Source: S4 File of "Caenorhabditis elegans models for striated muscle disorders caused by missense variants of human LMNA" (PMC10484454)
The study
The authors edit human LMNA missense variants, some linked to muscle disease and some of unknown significance, into the single C. elegans lamin gene, lmn-1, and test the worms' viability, swimming, nuclear migration and nuclear shape.

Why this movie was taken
It is part of the swimming assay, here with L4-stage worms homozygous for lmn-1(K331Q), the counterpart of human LMNA p.R331Q, treated as a variant of unknown significance. About 8–10 worms on an unspotted agar plate are flooded with M9 buffer and filmed through a light microscope with a smartphone at 30 frames per second for 30 s. The video was background-subtracted and binarized, so worms appear white on black; there is no fluorescent marker. Single panel. Grey text beside each worm is its tracking number and, after "b", the body-bend count from the Fiji wrMTrck plugin. No clock or scale bar is printed. A separate movie shows wild type.

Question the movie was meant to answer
How do lmn-1(K331Q) worms swim in buffer, and how does this vary between individuals?

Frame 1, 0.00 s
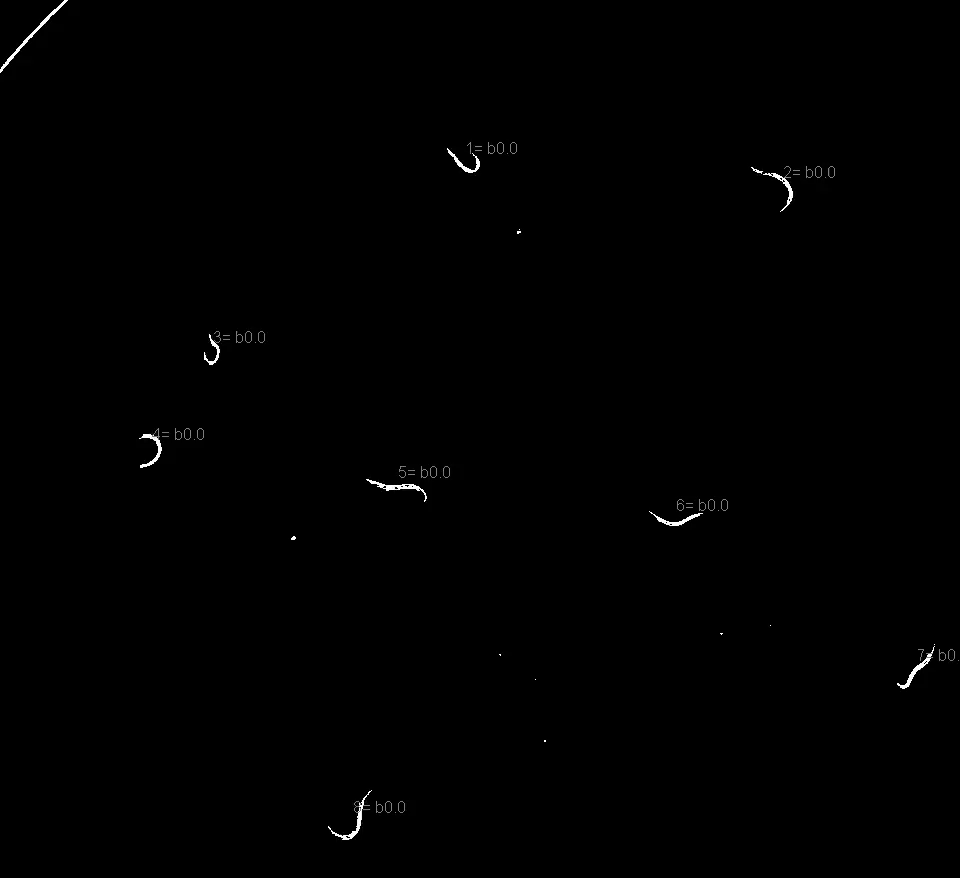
Each silhouette is a whole L4 worm, whose swimming depends on body-wall muscle: mononucleate striated cells in four longitudinal strips, two dorsal and two ventral. Cholinergic motor neurons contract one side while GABAergic neurons relax the other, and proprioceptive feedback helps carry the bend along the body. In low-viscosity buffer, wild-type worms are known to switch from crawling's S-waves to faster, longer-wavelength C-shaped thrashing, roughly one to two full cycles per second.

Every nucleus in these animals, including those of muscle, neurons and hypodermis, is lined by lamin carrying K331Q. Because LMN-1 is the worm's only lamin, no second lamin gene can compensate. A weakened lamina could impair muscle indirectly, through nuclear mechanics, anchorage or gene expression, so bend rate tests the whole neuromuscular output rather than the lamina itself.

Eight worms are tracked, all with counts at zero, caught at different bend phases: worm 4 holds a nearly semicircular C, worm 3 a tight hook, worm 6 a shallow arc, and worms 7 and 8 S-like curves. At least some muscle can therefore probably shorten one side strongly, but one posture cannot separate active thrashing from a held bend. Worm 3 looks shorter, possibly because it is younger or incompletely outlined.

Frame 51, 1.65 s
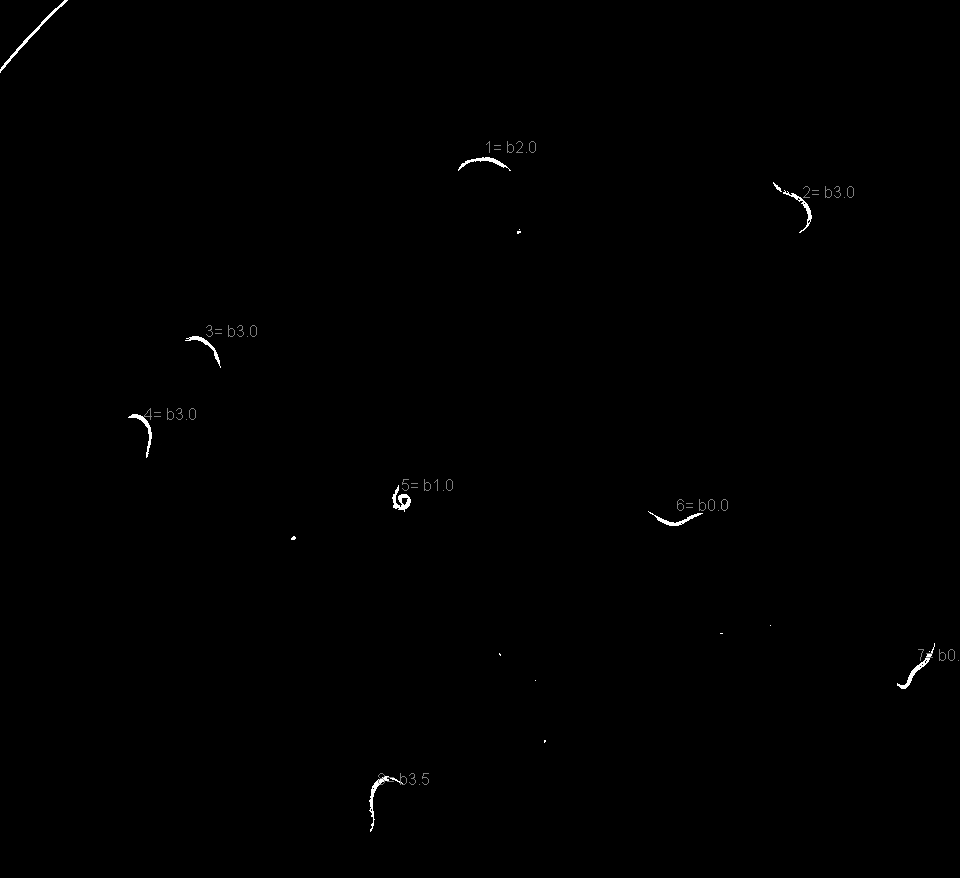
Most of these worms are thrashing at normal-looking rates, so K331Q lamin does not prevent rapid dorsal–ventral alternation. Worm 4 reverses its bend about every 0.3 s, and three full cycles in 1.65 s match its count of 3.0; each half-count is therefore probably one side's stroke. Worms 2 and 3 keep the same pace, worm 3 curling almost into a ring at 0.53 s and again near 1.15 s without losing it. Worm 8 is slightly faster at 3.5, and worm 1 lags at 2.0, although it still bends deeply.

Worm 5 coils briefly at 0.26–0.40 s, opens by 0.83 s, then winds into a tighter coil that closes at about 1.2 s and is still held at 1.65 s. Its muscle clearly shortens strongly, so its count of 1.0 probably reflects prolonged one-sided contraction, whether from uneven motor drive or a turning behaviour, rather than weakness.

Worms 6 and 7 hold their shapes with no bends. Quiescence, paralysis or death could explain this. Worm 3 straightens to nearly worm 4's length, so its earlier shortness came mainly from its posture or outline.

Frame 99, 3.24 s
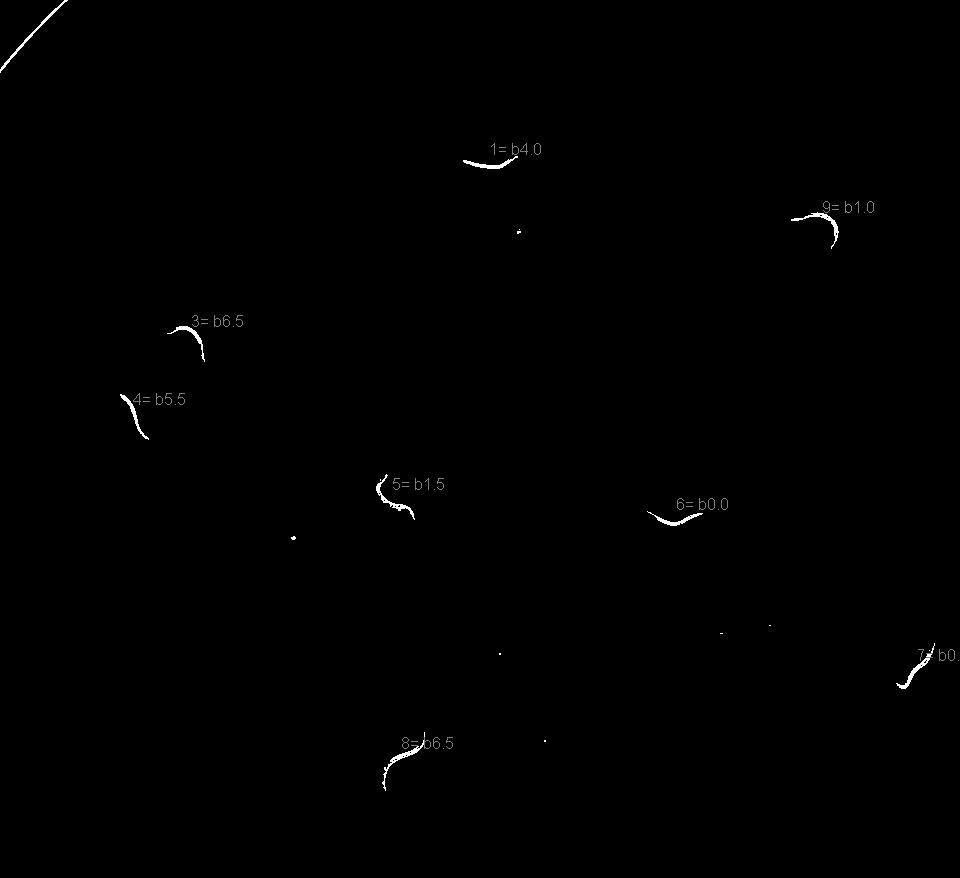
Worm 5's one-sided contraction proves reversible: the coil holds until about 2.64 s, roughly 1.4 s in all, then unwinds within half a second, and by 3.24 s the body carries bends to both sides. That argues against fixed contracture and suggests a motor circuit that sticks on one side before alternation returns. The count rises only to 1.5, so it captures this lost rhythm, not lost force.

Worms 3, 4 and 8 sustain roughly 1.6–2.2 cycles per second and shift by about a quarter to half a body length, so their alternating strokes generate thrust. Worm 1, at about 1.3 per second, barely travels; it stays bowed to the same side from 2.18 to 2.97 s, so delayed side-switching probably contributes to its lag. "Worm 9" is worm 2 re-identified by the tracker, still making deep alternating bends, so its reset count is not slowing.

Worms 6 and 7 remain rigidly unchanged for a further 1.6 s, which still cannot separate quiescence, paralysis and death.

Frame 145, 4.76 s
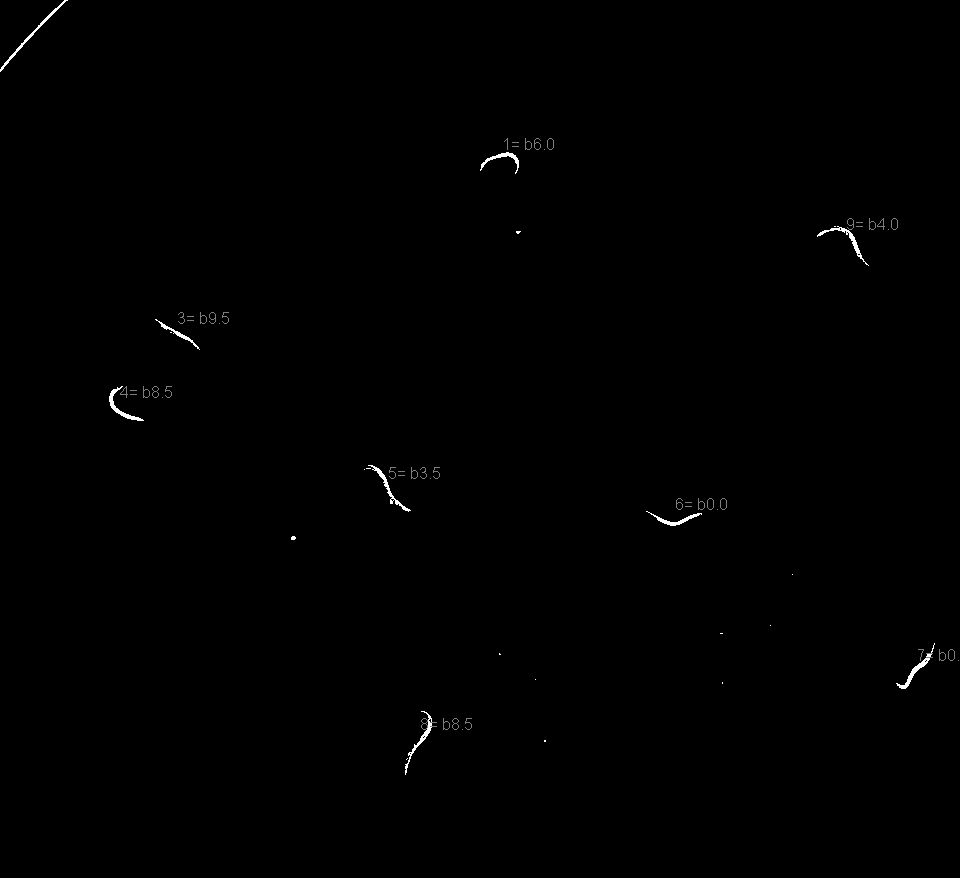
Worm 5's motor circuit has recovered a regular thrashing rhythm, showing that its K331Q muscle and neurons can support one. After staying bent to the same side from 3.50 to 3.73 s, it switches sides about every 0.3 s until 4.56 s, about 1.6 cycles per second, and its count climbs from 1.5 to 3.5.

Worm 8, until now among the fastest, pauses in turn: it coils at 4.00–4.30 s, opens into a hook by 4.43 s and is extended by 4.56 s, while its count sits at 8.0 from 3.83 to 4.63 s. Brief coiling is therefore not peculiar to worm 5, which weakens my idea of a sticking circuit; in both, it could be an episodic deep turn. Most worms in the matching wild-type movie also curl into rings and reopen, so a coil by itself is not a sign of K331Q.

Worms 3, 4 and 9 hold 2 cycles per second, with no sign of fatigue yet. Worm 1 remains near 1.3, again lingering on one side (3.50–4.00 s). Worms 6 and 7 stay motionless.

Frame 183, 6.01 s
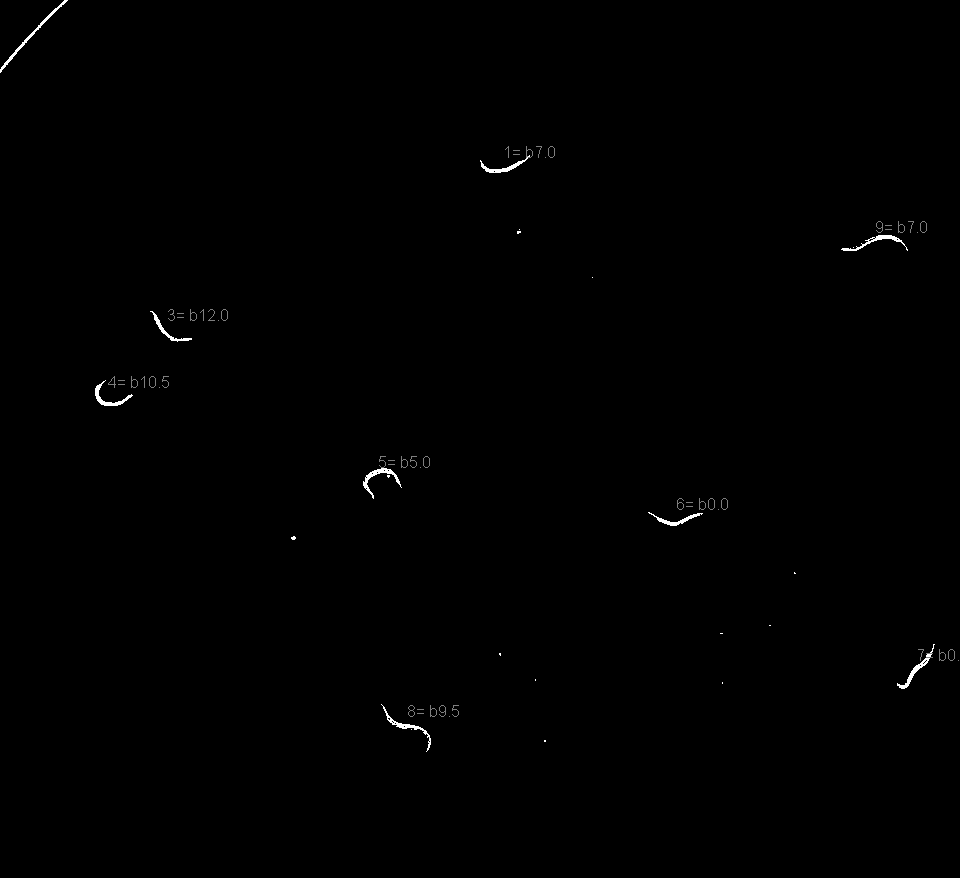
Alternation between the two sides now varies more from worm to worm, because some animals hold one bend longer. Worm 9 is fastest: its main bend flips about every 0.2 s, giving three cycles in 1.25 s (2.4 per second) and a shift of roughly a third of a body length. Worm 3 stays at 2 per second, and worm 4 eases to 1.6.

Worm 8 falls to 0.8 per second as it coils twice, at 4.96 s and again at 5.39–5.81 s, apparently toward the same side, with a full extension after each. Repetition makes a lasting turning bias, dorsal or ventral, more likely than a single escape-like turn. Worm 5's recovery was only partial: it lingers in a C at 4.96–5.19 s and slows to 1.2.

Worm 1 also drops to 0.8, staying bowed one way from 5.19 to 6.01 s while its deepest curvature shifts between body ends. Its muscle is still active, so delayed side-switching probably limits it. Worms 6 and 7 remain still.

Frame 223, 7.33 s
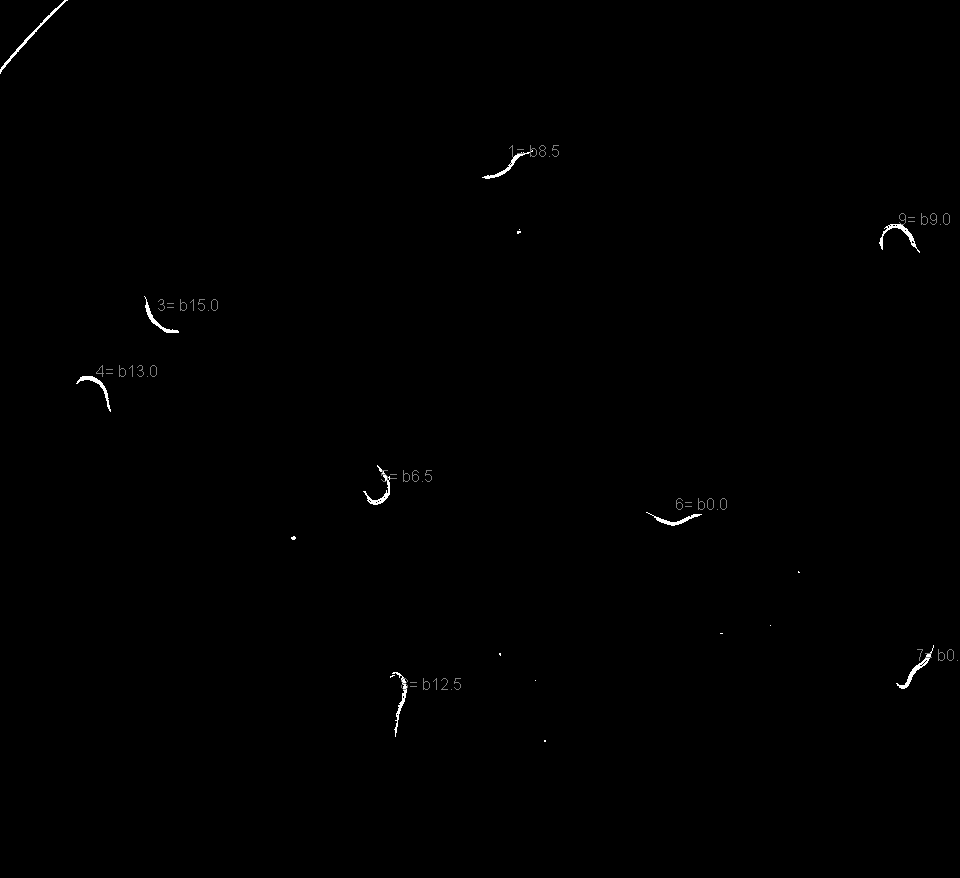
The swimming circuits of these animals switch between regular thrashing and brief one-sided pauses, and worm 8 shows how fast they can recover. After two coils, it alternates its bends without a pause and adds three cycles in 1.32 s (2.3 per second). That weakens my suggestion of a lasting turning bias; episodic turning fits better, and nerve and muscle keep their full pace afterwards.

Worm 3 also reaches 2.3 per second and worm 4 returns to 1.9, still without visible fatigue. Worm 9 slows to 1.5, holding a deep C to the same side at 7.10–7.33 s.

Worm 5 curls at 6.67 s, closes into a coil by 6.91 s and is extended by 7.10 s, so this episode is much shorter than its early 1.4-s coil, although it averages only 1.1 per second. Worm 1 also manages 1.1: it switches sides by 6.24 s, then holds a hook at 6.67–6.91 s toward the same side as its earlier long bow, suggesting recurrently unequal dorsal–ventral drive. Worms 6 and 7 do not bend.

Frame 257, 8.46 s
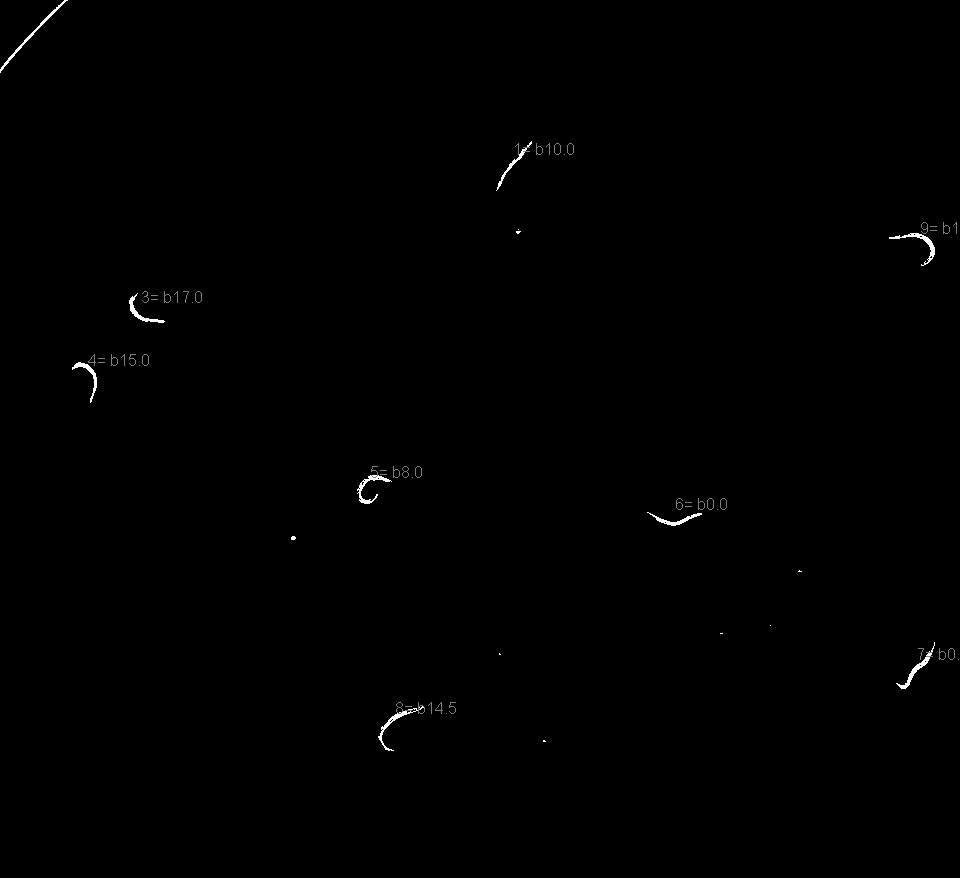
Alternation in several active swimmers runs at a similar tempo. Worms 4 and 8 repeat the same side-to-side sequence about every 0.56 s, and both counts rise by 2.0 (1.8 cycles per second). Worm 3 matches that count, and worm 9 keeps switching sides even after curling nearly into a ring at 7.90 s.

Worm 5 alternates a little more slowly, repeating the same bend after about 0.65 s with only a shallow reversal between, then bends to one side from about 8.2 s and tightens into a coil by 8.46 s, its count stuck at 8.0. Its low average therefore comes mainly from interruptions, not weak muscle; probably its motor circuit periodically shifts into one-sided drive, which could be turning behaviour.

Worm 1 differs: it bends clearly to one side at 7.90 and again at 8.26 s, but only straightens or barely reverses at 8.09 and 8.46 s. This supports unequal dorsal–ventral drive, although weaker muscle on one side would look similar. Its 1.3 per second thus includes shallow strokes. Worms 6 and 7 remain motionless.

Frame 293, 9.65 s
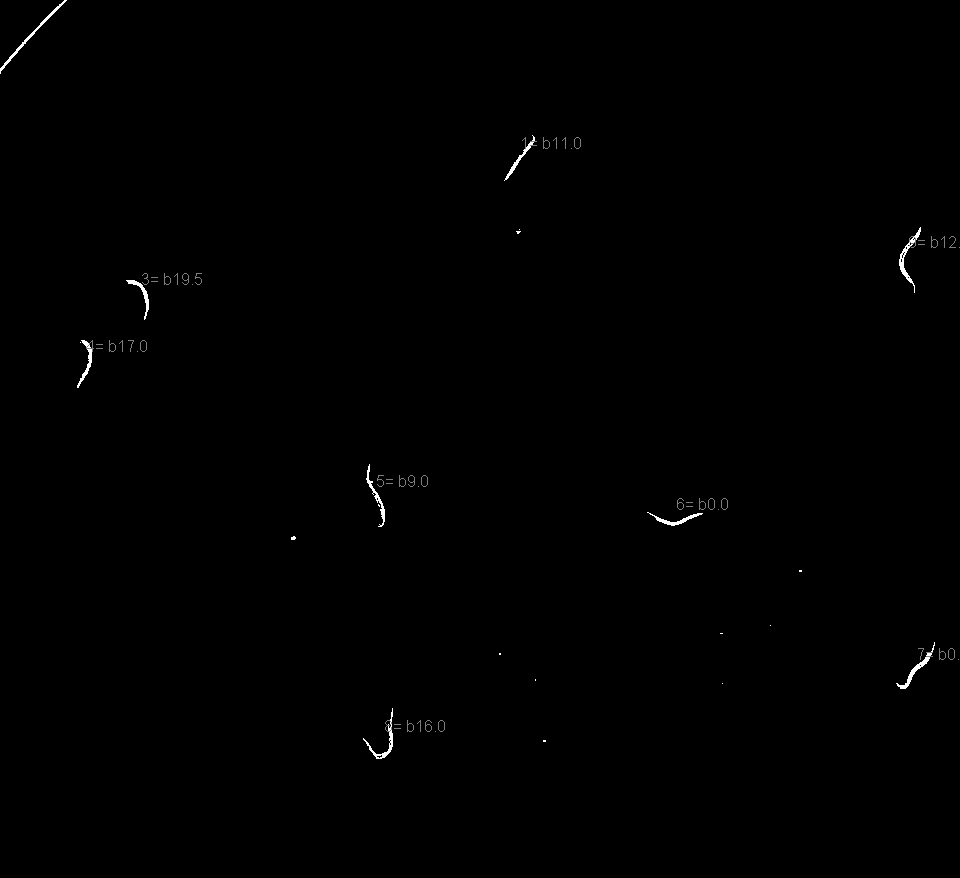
Worm 1's neuromuscular system can bend the body strongly to both sides. It forms a deep hook at 9.05 s, passes through an S at 9.25 s and curls oppositely by 9.45 s. That weakens my suggestion of weaker muscle on one side; irregular timing or variable motor drive better explains its slow 0.8 cycles per second.

Worm 5's coil is again brief: still closed at 8.66 s, it is extended by 8.85 s. It then stays nearly straight, without a deep opposite bend, before lingering in a C at 9.25–9.45 s on the coiled side, so a failed reversal again holds it near 0.8. Worm 9 also curls into a ring at 8.6–8.8 s and then resumes switching, adding to the evidence that deep turns are widespread here.

Worm 8 slows without coiling: its U-shaped bend recurs after about 0.8 s (1.3 per second), so the rhythm itself can lengthen. Worms 3 and 4 continue at 2.1 and 1.7, without clear fatigue; worms 6 and 7 stay motionless.

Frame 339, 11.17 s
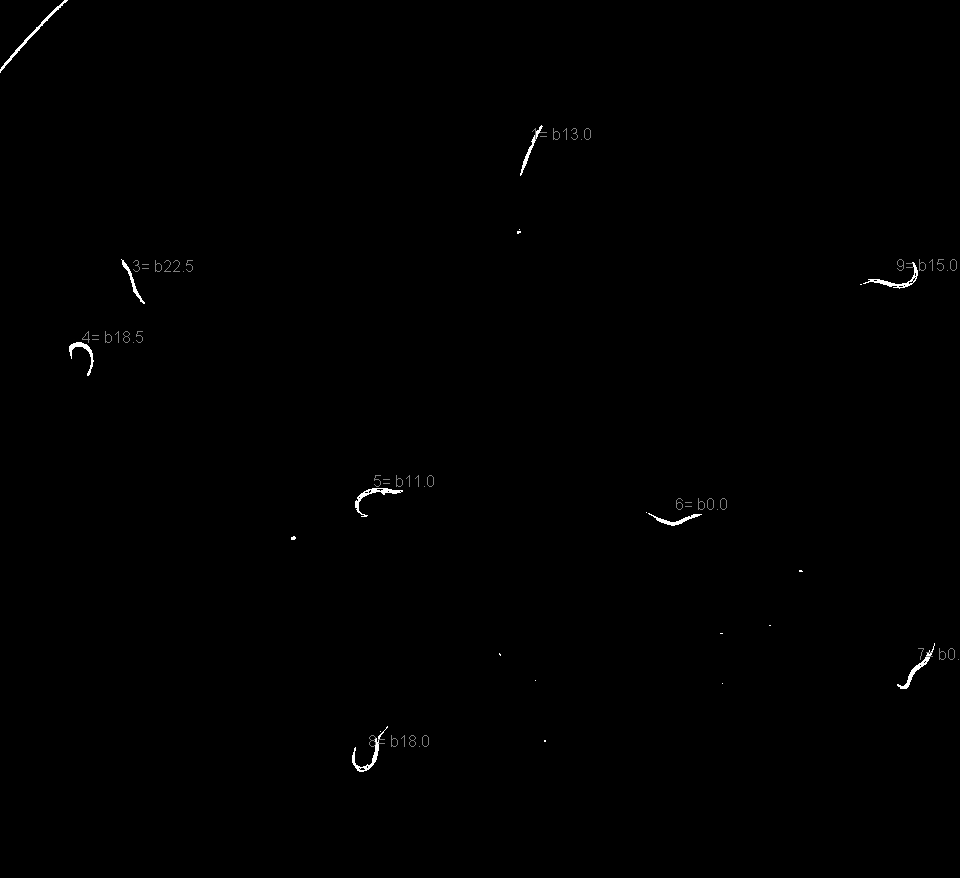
The swimmers now slow in different ways, so bend rate alone hides distinct motor states. Worm 8 keeps a slowed but regular rhythm: the same U returns at 10.41 and 11.17 s, with one full cycle added every 0.76 s (1.3 per second). That suggests a longer oscillator period, not an interruption.

Worm 4, previously among the steadiest, switches sides by 10.14 s, then stays bent the other way from 10.41 to 11.23 s, nearly closing into a ring. Its rate falls to 1.0, but such deep bending argues against weak muscle; a turn or prolonged one-sided drive is likelier. Worm 5 holds a hook at 9.85–10.18 s, then passes through nearly straight and shallow S postures until a clear bend forms at 10.84 s and reverses by 11.17 s, averaging 1.3.

Worm 1's 1.3 per second overstates its effort: it bends mostly at one end, hooking opposite ways at 10.41 and 10.90 s while the rest stays nearly straight, so bends may not be spreading along the body. Worm 3 holds 2.0, though its straight poses may just be mid-stroke sampling. Worm 9 still alternates deeply; worms 6 and 7 remain motionless.

